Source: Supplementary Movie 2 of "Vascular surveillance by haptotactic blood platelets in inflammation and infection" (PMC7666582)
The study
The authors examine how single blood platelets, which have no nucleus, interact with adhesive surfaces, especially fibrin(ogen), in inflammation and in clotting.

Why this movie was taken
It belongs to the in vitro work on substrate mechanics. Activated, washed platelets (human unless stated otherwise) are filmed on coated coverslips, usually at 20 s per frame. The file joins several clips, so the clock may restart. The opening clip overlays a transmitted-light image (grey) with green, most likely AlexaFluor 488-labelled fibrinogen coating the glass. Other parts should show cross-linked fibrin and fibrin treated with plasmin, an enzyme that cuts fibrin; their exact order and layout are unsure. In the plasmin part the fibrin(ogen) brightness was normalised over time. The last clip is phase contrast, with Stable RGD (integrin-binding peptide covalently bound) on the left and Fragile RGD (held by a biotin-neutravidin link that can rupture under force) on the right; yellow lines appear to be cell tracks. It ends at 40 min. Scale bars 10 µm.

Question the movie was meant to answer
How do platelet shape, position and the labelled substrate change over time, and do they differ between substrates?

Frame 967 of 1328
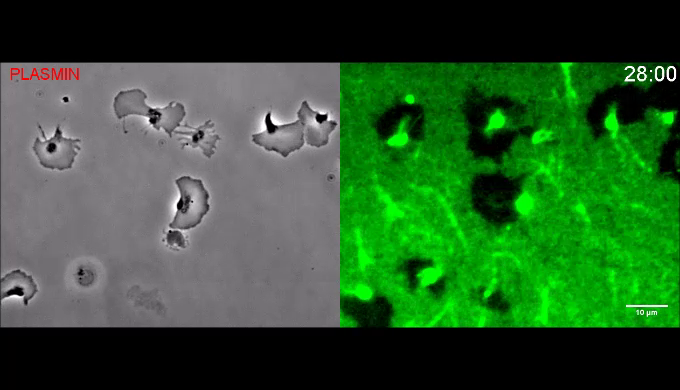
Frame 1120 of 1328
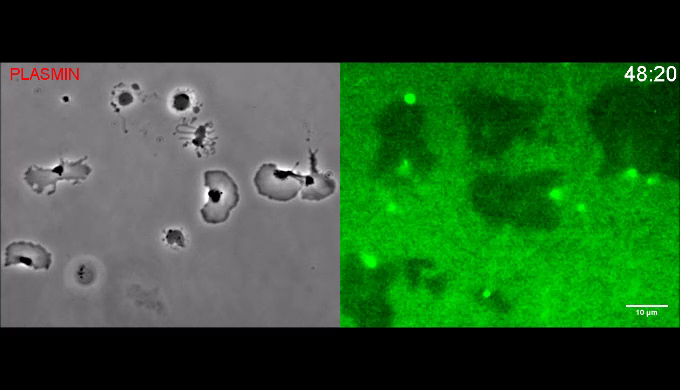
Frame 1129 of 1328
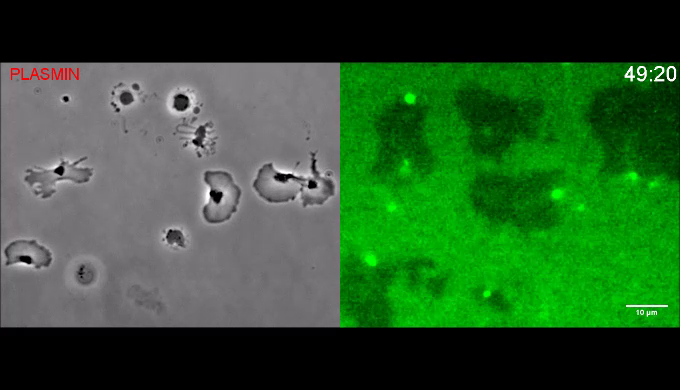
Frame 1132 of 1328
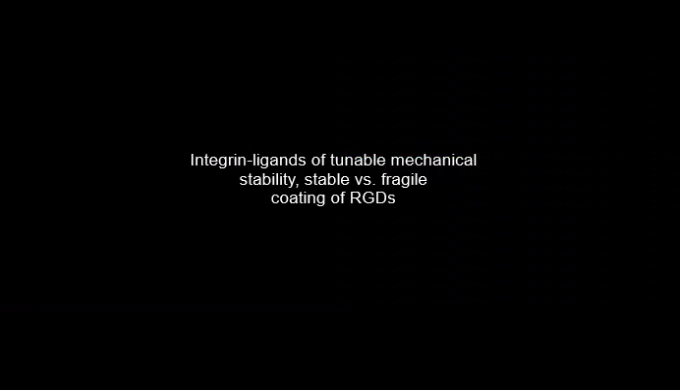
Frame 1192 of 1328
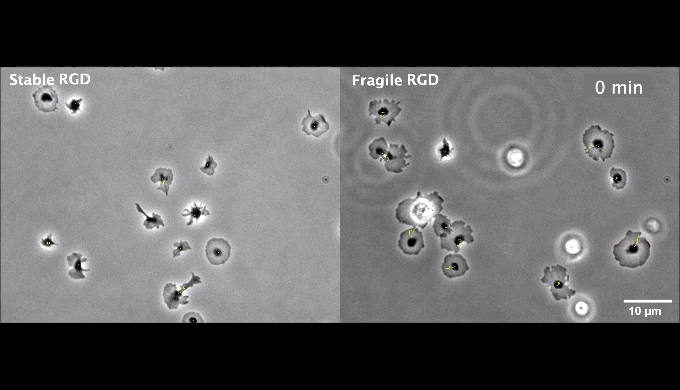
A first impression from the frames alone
One platelet is pulled into two opposing lobes that collapse together and end as two separate bodies, with its fibrin deposit lost in the same step. At 39:00 the platelet has two spread lobes and a bridge. By 43:20 both lobes are gone: one end is a round dense body, the other a pale body ringed by droplets, and both persist to 49:20. The earlier notes place the collapse between 39:20 and 40:00 with the bridge still intact, so tearing did not start it. Collapse of both ends at once suggests a signal or tension drop shared across the bridge. The two ends look different afterwards, as if only one kept the dense contents. Compact fibrin spots with no cell on them stay visible through this interval, so general digestion alone poorly explains the abrupt loss of this deposit; integrin closure or release is a better guess. A calcium-driven procoagulant switch is known in platelets, but a switch spanning a stretched two-lobed cell would be worth documenting. Single cell.

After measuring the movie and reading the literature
Two-lobed platelet collapses everywhere within forty seconds
In one plasmin-treated clip, one platelet stretched into two spread lobes collapsed into beads and a dense ball within 40 seconds, lost its already shrinking fibrin spot in the same step and ended as two round bodies, which resembles the known procoagulant "ballooning" of platelets, although no marker was used to test that.

What is not tested comes first: there is no calcium, annexin or mitochondrial signal, no faster imaging and no matched clip without plasmin. Mechanism is inference, and the event is one cell among about ten.

The event itself is real. A platelet on plasmin-treated fibrin had been drawn into a broad thin left lobe and a small right lobe holding the granules, joined by a narrow bridge. At 39:20 both lobes are spread. At 40:00 both are gone: the left lobe and bridge are a string of beads, the right lobe a dense haloed ball. The 39:40 image was not decoded, so which end failed first is unknown. The bridge is still drawn at 40:20 and fades over the next minutes, so complete separation followed the collapse.

Three details change the first reading. The left body is not a surviving lobe; it reassembles from beads by 42:00, while the right body enlarges and pales, with the caution that these are thresholded areas. The granules were at the right end beforehand, so the difference between the bodies is older than the collapse. And the fibrin spot was already dwindling, from 392 to 17 bright pixels in 20 minutes. Its last step is abrupt, 6712 to 516 while a neighbour held at about 11000. A weak gain of light around it, while the far background did not rise, is compatible with the deposit moving out of focus, but cleared patches elsewhere also brightened. Its fate is open.

The cell began with two dark centres. Its area, 1707-1846 px, is the largest in the field but close to single neighbours, 1389-1712 px; it had one deposit and no seam. One platelet is favoured, not proven.

A whole-cell procoagulant or necrosis-like switch fits best, about 50%; integrin closure in such platelets is known. With one cytoplasm, no special signal across the bridge is needed. Recoil and light damage remain. Counts speak against a rule: one of two two-lobed cells collapsed, and one of two rounding cells lost its fibrin.

It did not repeat in four other movies, which are mostly unsuitable, or in other clips, where my detector was not specific. Passages of the paper and Fig. 2 report only restored migration. The nearest work describes synchronised ballooning of touching platelets; another shows blebbing of platelets pulling on fibrin. What remains new is the geometry: one stretched platelet ending as two bodies.

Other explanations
(1) Adhesion failure and recoil after ligand loss, about 25%. For: substrate cleared under the cell, deposit nearly gone beforehand, bright halo suggesting the ball rose. Against: beads stayed around both old outlines, the two ends did not come together, and the bodies later enlarged and paled.
(2) Membrane rupture or light damage, about 15%. For: abrupt; a second cell turned pale and round between 19:20 and 24:00; the methods mention fluorescence-induced toxicity. Against: the ball was dense at first; most neighbours under the same light stayed spread or motile.
(3) Two platelets from the start, collapsing together; about 15% for identity, independent of mechanism. For: two dark centres, largest area. Against: area far below two cells, one deposit, no seam, centres merged.
(4) Splice, focus or display artefact, below 3%: one acquisition is skipped at decoding, but neighbours stay in focus and continuous.
Where the fibrin went is undecided. A check speaks against simple disappearance: rings 12-33 px from the spot gained about 3 grey levels while the far background did not rise (97.2 to 96.3). Summed over that area this could hold the missing light, so lifting out of focus is compatible. But the difference picture shows similar gains in cleared patches under other cells, so the gain is not specific. Release, digestion and defocus all remain open.

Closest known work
Nearest: PMC5459805 (opened, passages). Touching platelets balloon in synchrony after a calcium plateau; needs thrombin and phosphatidylserine, not connexins. Same: near-synchronous rounding of linked units. Differs: separate cells in aggregates, synchrony defined within 5 min, collagen or plasma, dyes used. Left as new: only the geometry, one stretched two-lobed platelet ending as two bodies, on plasmin-treated fibrin.
PMC7062866 (opened, passages): review; rounded balloon forms with vesicles, integrin closure. No two-lobed cell.
PMC3562181 (opened, passages): thrombin-activated platelets pulling on fibrin expose phosphatidylserine, bleb and shed vesicles. No plasmin, no two-lobed cell.
PMC5500533 (opened, passages): thrombin-driven lamellipodial dynamics; no collapse reported in the passages read.
PMC6012506 (abstract only): ballooning and microvesiculation on collagen.

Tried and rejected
Two cells from the start: a first segmentation gave about 2,750 px because it merged the spiky neighbour; re-cut it is near one-cell size. Other clips: an abrupt-change detector flags the event, score 20.0 at frame 1057, but only third in its own clip (the top score, 37.1, was at the image edge and was not inspected at that spot) and lower than many peaks elsewhere (up to 45 in the cross-linked clip and 66 in Movie 7), so it is not specific. Eight peaks were viewed: drifting cells or ordinary migration, no collapse; the highest cross-linked-fibrin peaks, near where the opening stills show a bright cell landing, were not viewed closely. Absence elsewhere is therefore weak. Lower-left cell: rounds without beading across clock jumps and keeps its fibrin, not a repeat. Missing fibrin light: a non-specific gain of about 3 grey levels nearby, inconclusive; comparing it with other cleared patches numerically was not done because the call limit was reached.

